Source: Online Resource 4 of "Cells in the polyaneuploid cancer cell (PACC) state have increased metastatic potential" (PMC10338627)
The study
The authors treat PC3 (PC3-luc) human prostate cancer cells with 6 µM cisplatin for 72 h to obtain cells in the polyaneuploid cancer cell (PACC) state: enlarged, non-dividing cells with extra DNA. They compare the motility, stiffness and shape change of these cells with untreated parental cells.

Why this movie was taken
It is part of the deformability tests. PACC-state cells were loaded into a collagen-coated PDMS device in which parallel microchannels (200 µm long, 10 µm high; made in widths of 3 to 50 µm) connect two chambers, with a 0-20% FBS gradient across them. The caption says 20 µm channels. Label-free transmitted light, 10X objective, no fluorescent marker; one image every 30 min. The caption says 48 h, but other parts of the paper give 24 or 36 h. The file has 78 frames, with no printed clock or scale bar. The ladder-like band near the top is presumably the channel array; the frames are unlabelled, and the channel width, seeding side and gradient direction cannot be confirmed.

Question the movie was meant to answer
How do PACC-state cells behave, in position and shape, at and in channels of this width?

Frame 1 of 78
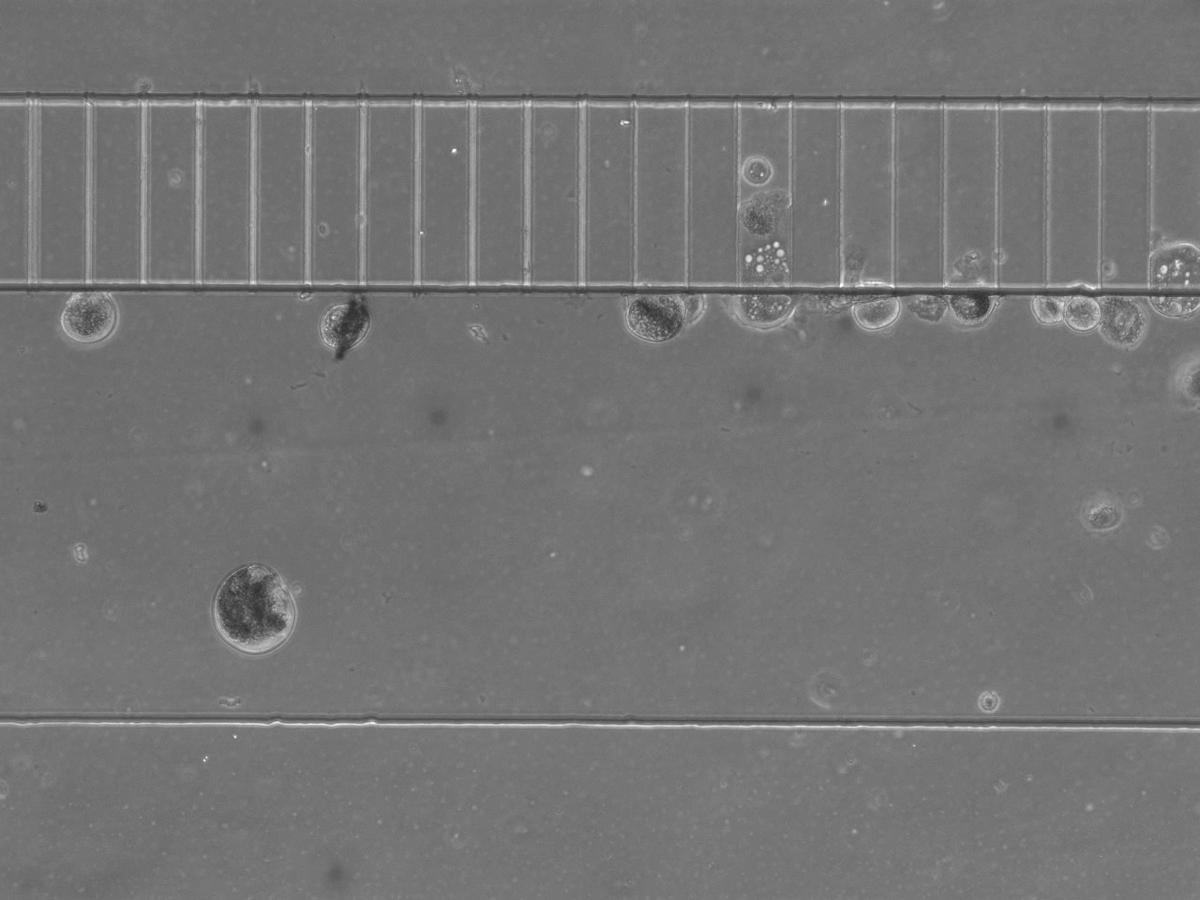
PC3 prostate cancer cells in the PACC state sit in a collagen-coated device that pits their size against confinement. Cisplatin crosslinks DNA, and these survivors keep growing and gaining DNA without dividing. In other migrating cells, serum factors bias actin protrusion, collagen gives integrins a grip, and actomyosin pulls the body through; in tunnels narrower than the nucleus, that stiff organelle resists passage (PMC12022946). The test is whether such large cells can deform enough to enter and cross.

If the array spans the stated 200 µm, the largest free cell is nearly 90 µm across and several at the array edge are 45–60 µm, so they would have to flatten greatly under a 10 µm ceiling. Most cells are rounded, with little visible spreading, as expected soon after loading. They line one edge of the array, probably carried there by loading flow, so their position is not yet evidence of chemotaxis. One large cell with bright, refractile vacuoles or droplets straddles the edge; a small round body and a larger, granular, irregular one lie deeper in the same lane. Several cells look dark inside, but the flat contrast of this image cannot separate damage from optics.

By the same scale, with about 10% uncertainty, the crowded half has spaces about 50 µm wide. Cells occupy only some of them, so open channels probably alternate with solid PDMS walls of similar width. The thick single lines in the other half are probably the narrowest channels, only a few micrometres wide. Neither matches 20 µm.

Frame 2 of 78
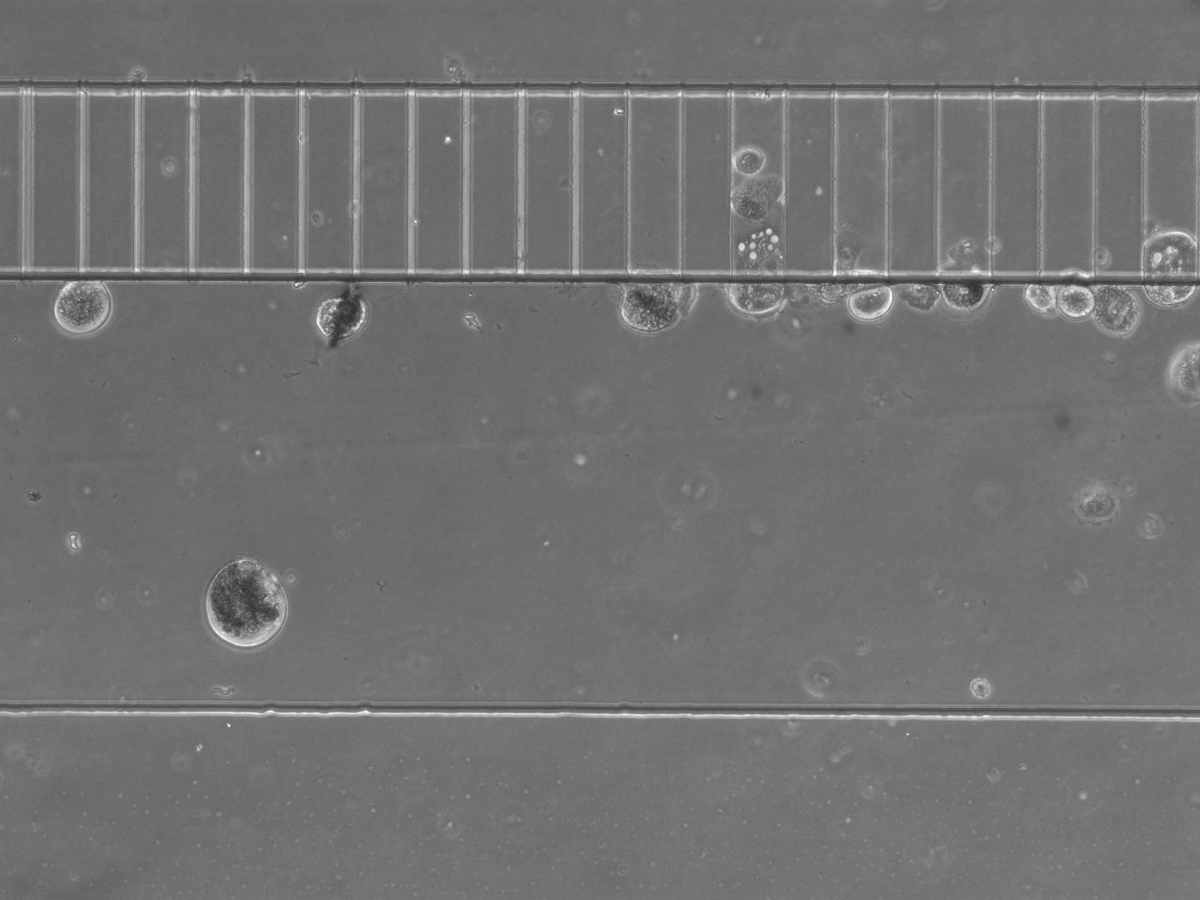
Over this half hour the PACC-state cells stay in place rather than migrate: relative to the array, none clearly enters or advances, once a small shift of the whole view is discounted. Those at the edge remain rounded, with no clear leading protrusions, so adhesion to collagen and actin-driven polarity are probably still weak.

What changes is inside some cells. The dark material in the large free cell is redistributed while its outline stays round and its position barely changes. The large vacuolated cell at the far end of the row also shows a different arrangement of bright inclusions. Cytoplasmic movement could do this, but so could a loosely attached cell rolling, or a focus change.

The larger of the two deeper bodies reaches one side of its lane. Both vacuolated cells appear bounded by lane lines about 50 µm apart, which supports reading these broad spaces as open channels, though overlap in projection could mislead.

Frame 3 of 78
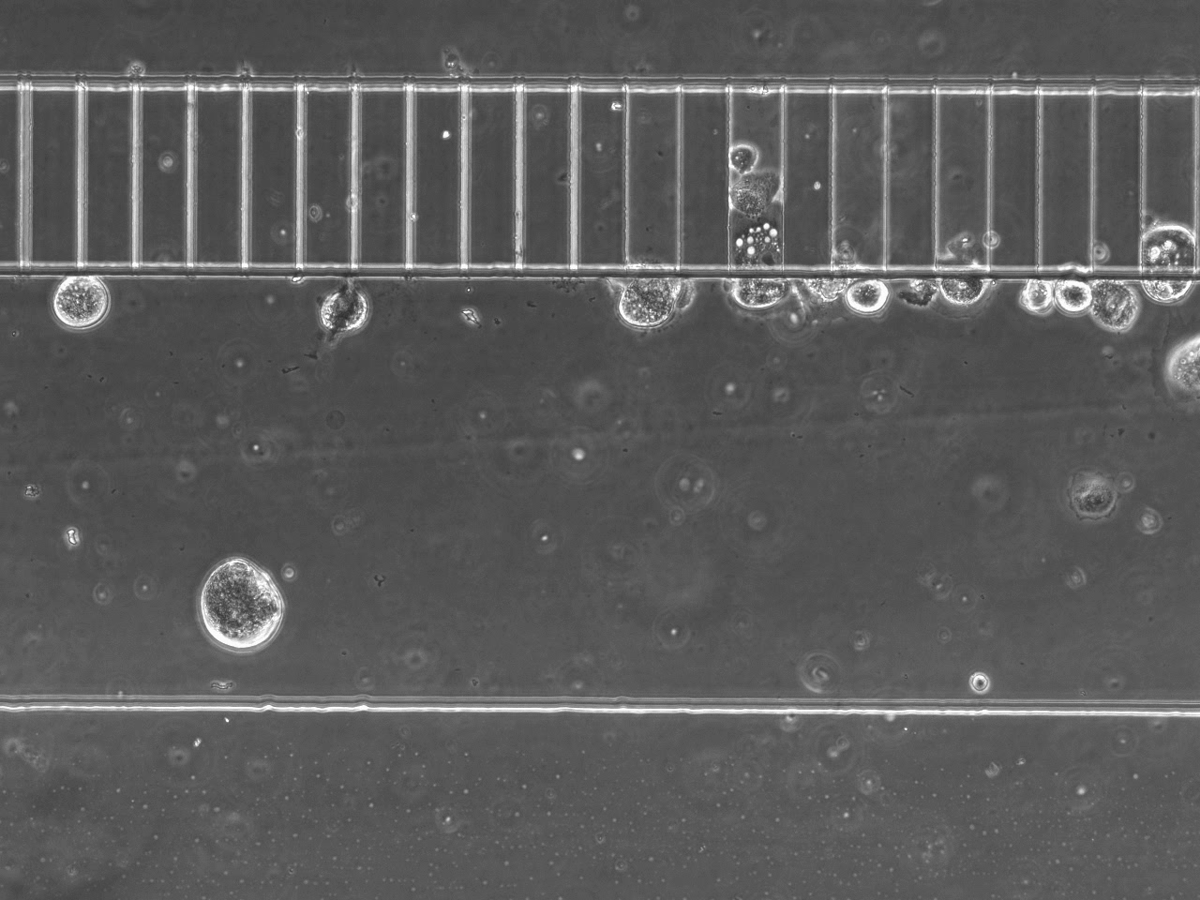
The PACC-state cells still hold their positions and none makes a clear advance into the array; the large vacuolated cells stay at the lane mouths, and the bodies deeper in the lane barely shift. The system therefore still looks limited by adhesion or polarity, before squeezing is really tested.

The first hint of attachment may be thin, ragged margins around the isolated cell in the chamber, the big cell at the edge of the view and parts of the row along the array. These could be actin-driven lamellae gripping collagen, but a faint scalloped rim already surrounded the isolated cell, and contrast is much sharper now, so new spreading is not established.

The large free cell now looks more evenly granular, and an edge cell has lost much of its dark patch. Some of the dark material therefore probably reflected optics, cell rotation or loose debris, as on the small cell whose dark streak has largely cleared.

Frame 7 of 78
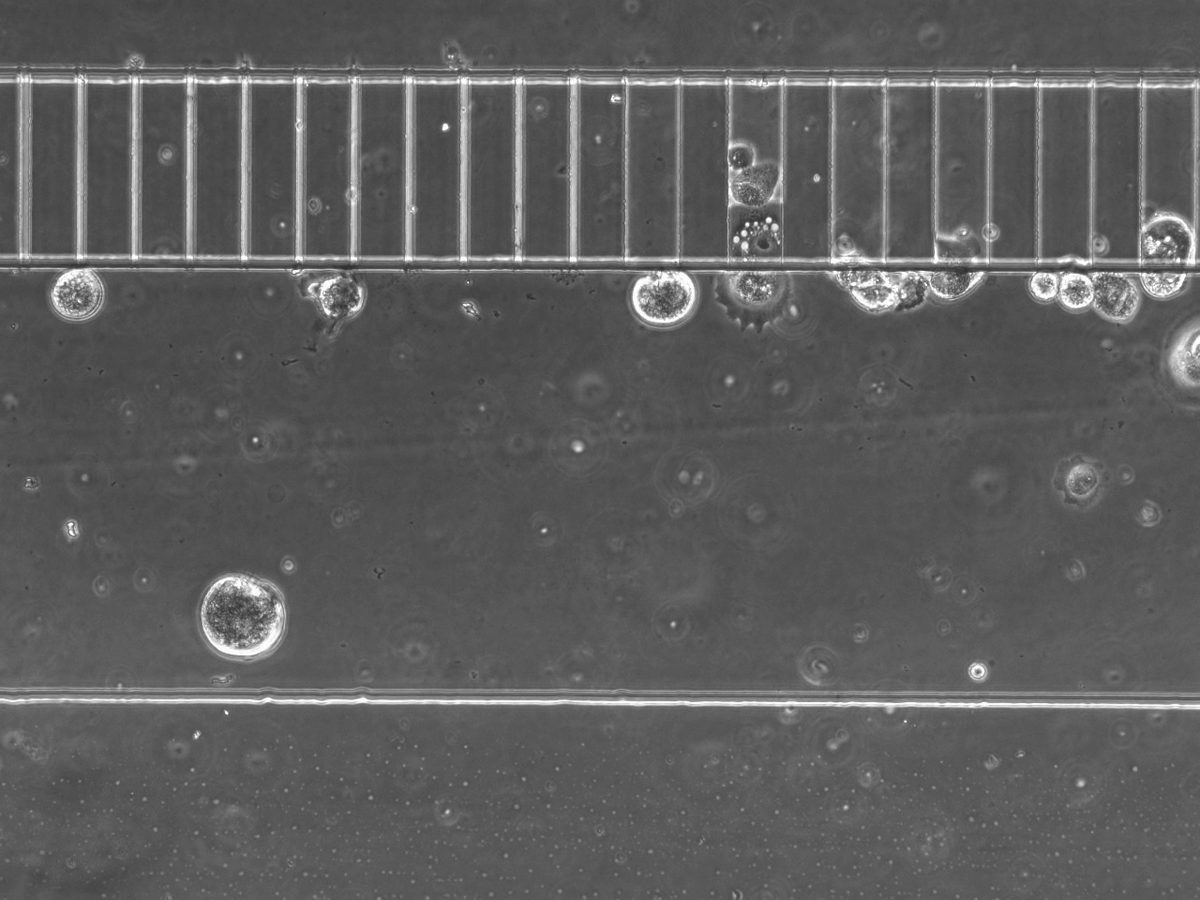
Some PACC-state cells are now probing the collagen with actin-driven spreading, though none clearly crosses an array lane over these two hours. The granular cell at the mouth of the occupied lane spreads a broad, scalloped lamella, probably anchored by integrins at its points, so spreading is now established. A cell in the neighbouring cluster extends a similar sheet tens of micrometres, then withdraws it within half an hour, as expected if adhesions fail or actomyosin contraction wins.

Both of these sheets extend into the chamber, away from the lanes, while the next cell along reaches only a small, thin sheet just inside a lane. Protrusion therefore looks exploratory rather than committed to the channels. Another edge cell does the opposite: it loses its irregular flank and becomes a smooth, bright sphere, suggesting detachment or contraction; mitosis cannot be judged without a DNA marker.

Inside the occupied lane, the larger body flattens across the width but does not advance. The droplet-filled part inside the mouth and the spreading part outside could be one straddling cell or two cells overlapping at the edge.

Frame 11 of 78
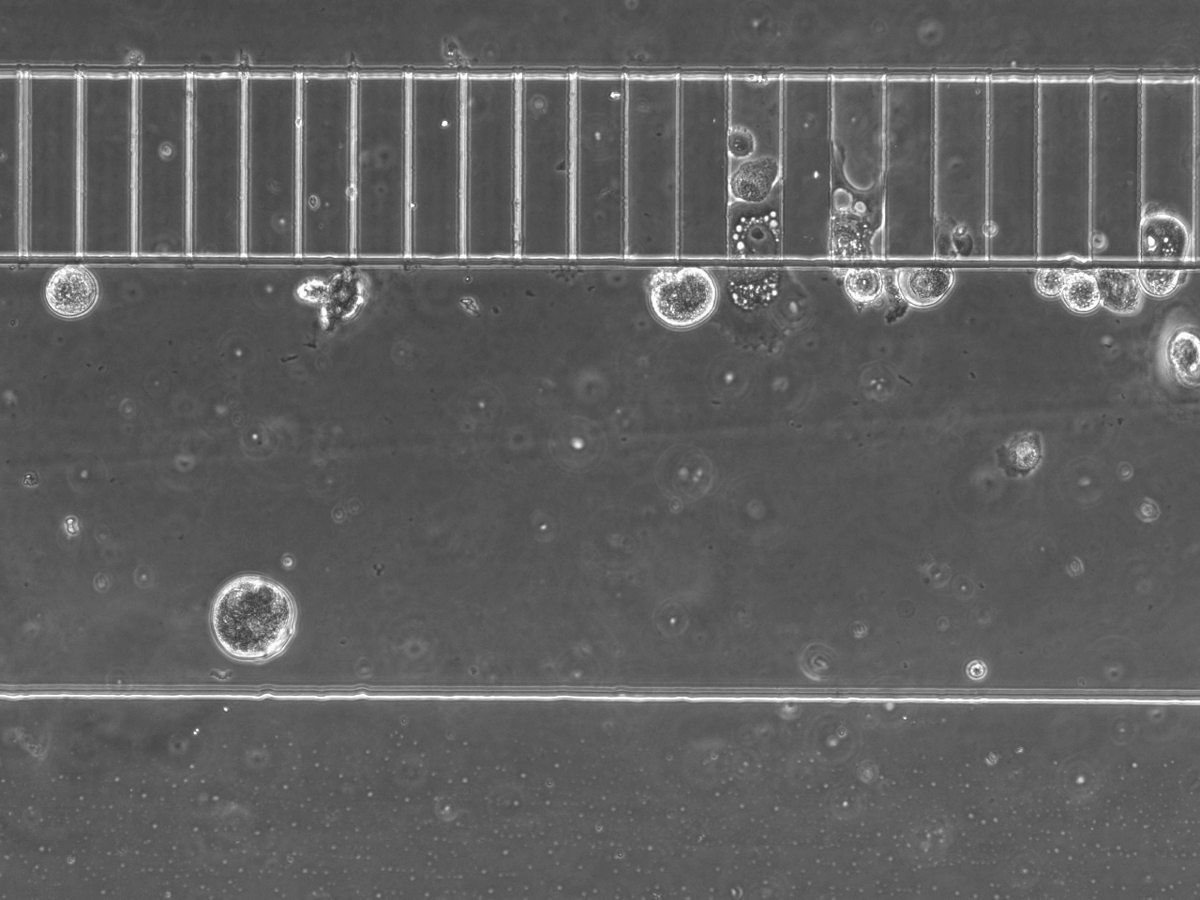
A PACC-state cell now commits to a lane, the first clear entry. From the cluster at the array edge it drives a thin sheet inward. If the array is 200 µm long, its tip has reached about 130 µm, gaining some 20–30 µm each half hour, and the granular, droplet-bearing body follows through the mouth. The front is concave, with arms leading along both walls. Integrin grip on the coated walls probably supports actin protrusion there, while actomyosin pulls the body in. The sheet fills a lane about 50 µm wide, which confirms that these broad spaces are open; the equally broad space beside it stays empty and is probably solid wall. Sideways confinement is therefore mild, and the stated 10 µm ceiling should be the tighter limit.

Direction is still mixed. The next cell along withdraws the small sheet from its own lane, while the isolated chamber cell crawls about 65 µm, mostly parallel to the array, so chemotaxis remains unproven. The spreading cell at the occupied lane flattens further and exposes droplets like those inside, favouring one straddling cell. The bodies deeper in that lane barely advance.

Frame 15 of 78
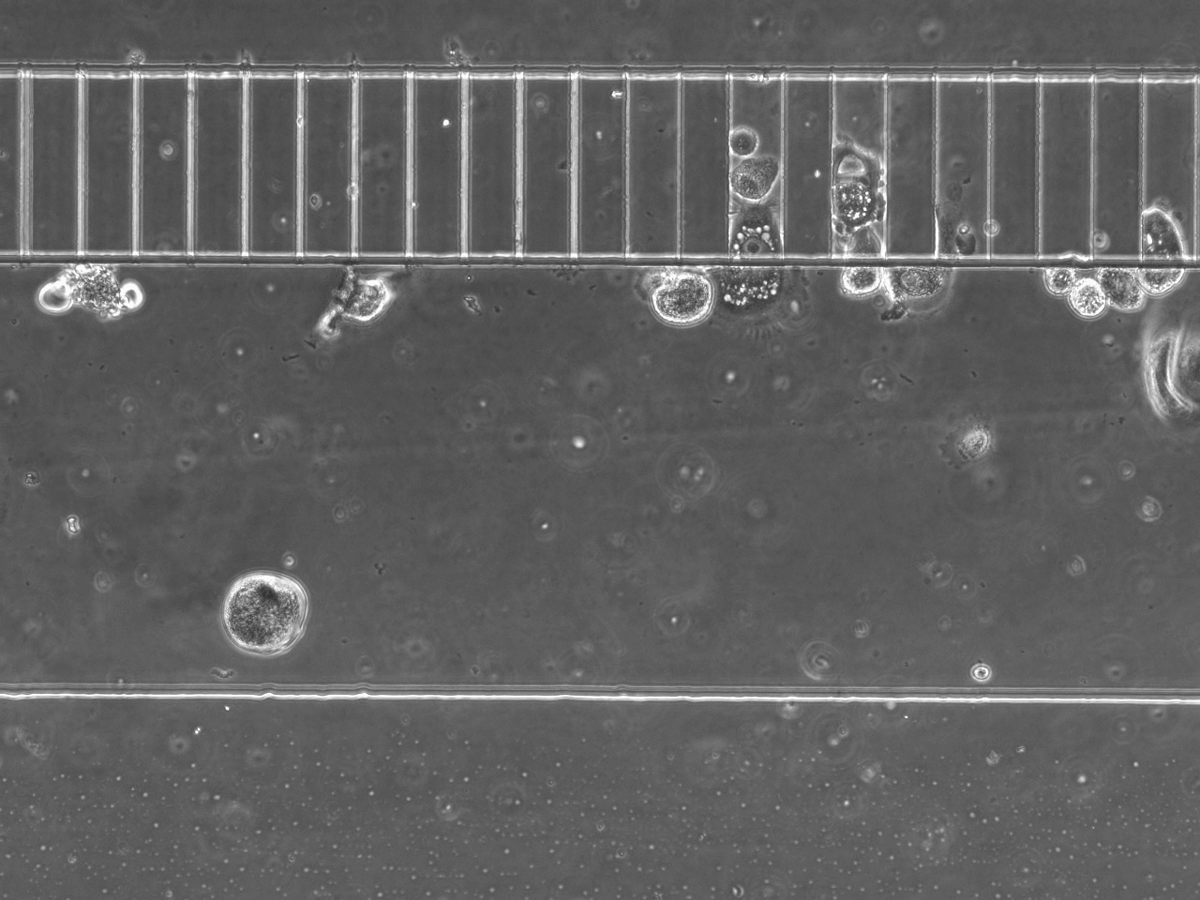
The PACC-state cell that committed to the lane now brings its bulk inside. At the assumed scale, its droplet-rich body advances about 35 µm in two hours. The thin front first reaches about 165 µm into the lane, then pulls back to a blunter edge near 130 µm as the body catches up. Actin-driven extension followed by actomyosin contraction would explain this sequence, so passage is stepwise. A bright, round cell that lay beside it before entry stays at the mouth, touching its tail, so the material left behind is probably a neighbour.

A different fate appears at the opposite end of the row: a smooth, round cell becomes lumpy within an hour, then inflates large, clear blebs. Cortical contraction probably forces membrane off a weakened actin cortex. After cisplatin, apoptosis is plausible, but without a death marker or loss of the cell body, nonlethal blebbing remains possible.

The big cell at the edge of the view spreads into a long, folded shape. The isolated chamber cell crawls another 50 µm, still mainly parallel to the array, while the bodies in the first occupied lane remain nearly stationary. Motility thus varies greatly between these cells.

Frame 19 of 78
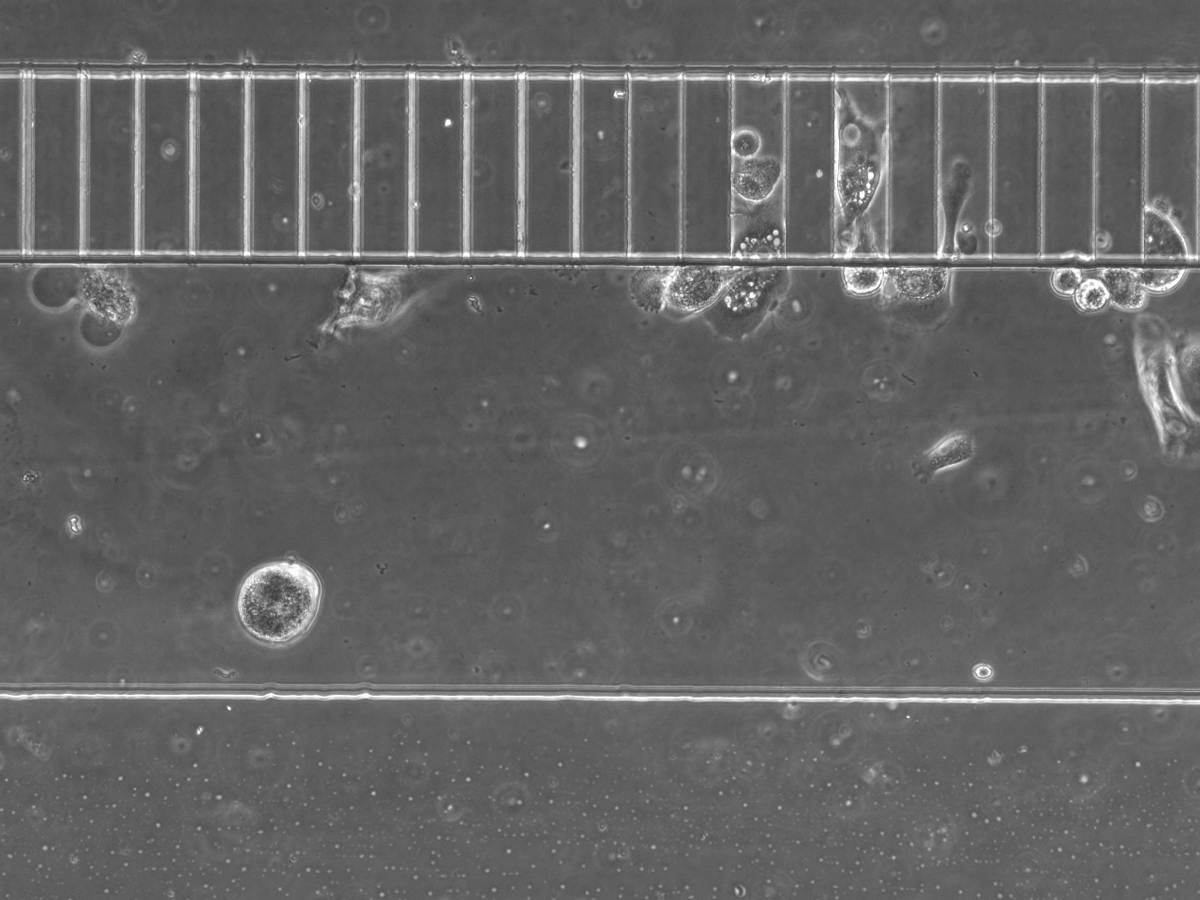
The blebbing PACC-state cell is now probably dying: its blebs swell into faint, transparent balloons about 50 µm across by the assumed scale, and its granular body loses its bright halo. That fits a failing membrane and lost cytoplasm, though apoptosis and lytic death cannot be separated without a marker.

The cell committed to the lane extends again, its leading arms reaching about 180 µm in. A round vacuole-like body moves some 30 µm and the droplets somewhat less, while a thin tail stretches toward the mouth. Its narrowing body is therefore stretching as it advances, probably as rear adhesions release slowly. Its neighbour sends a slender, club-ended process about 100 µm into the next lane, probing without committing its body.

At the first occupied lane, the droplet-filled part withdraws toward the chamber as the outer part spreads outward. This shared shift favours one straddling cell. Beside it, a formerly spherical cell re-spreads, so rounding need not mean death. The isolated chamber cell elongates and crawls about 30 µm, slightly away from the array.

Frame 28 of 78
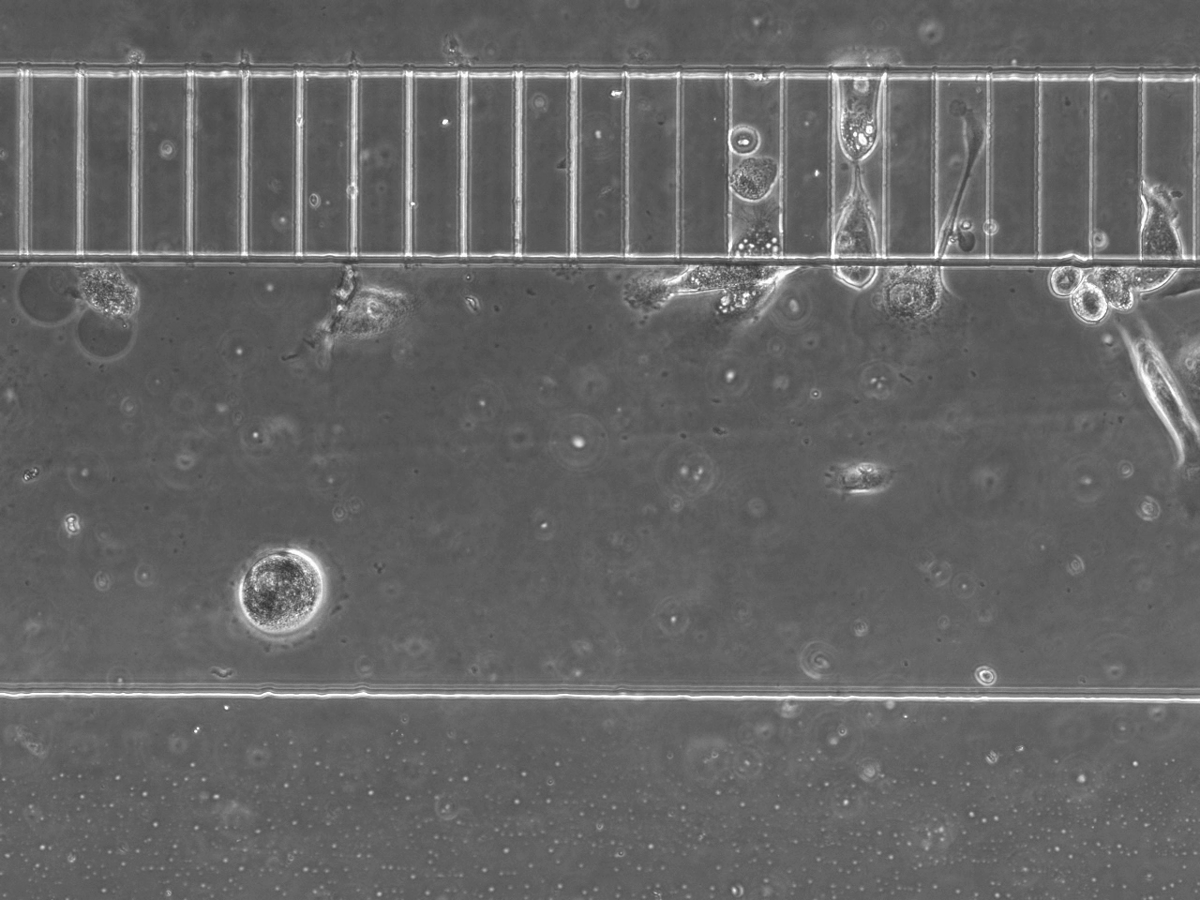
A PACC-state cell now brings its front out of the far end of the lane, the first crossing by any part of a cell here. By the assumed scale, its droplets advance about 60 µm in 4.5 h while a thin fan spreads into the opposite chamber, probably by actin protrusion freed from the walls. The main body is still inside. Behind it, a tapered strand joins it to a second mass entering from the mouth. This mass grows in from the bright, round cell that has waited there since before entry, so it is most likely a follower rather than trailing cytoplasm; complete passage of the leader is still unproven.

The neighbour's process thins and lengthens to about 165 µm while its bulky body stays in the chamber. Its front can therefore penetrate without pulling the rest along, perhaps because rear adhesions, cell bulk or the nucleus resist.

The dying cell's balloons persist without recovery, and the largest free cell stays round. The isolated cell crawls about 95 µm, mainly along the array, so motility alone does not ensure entry.

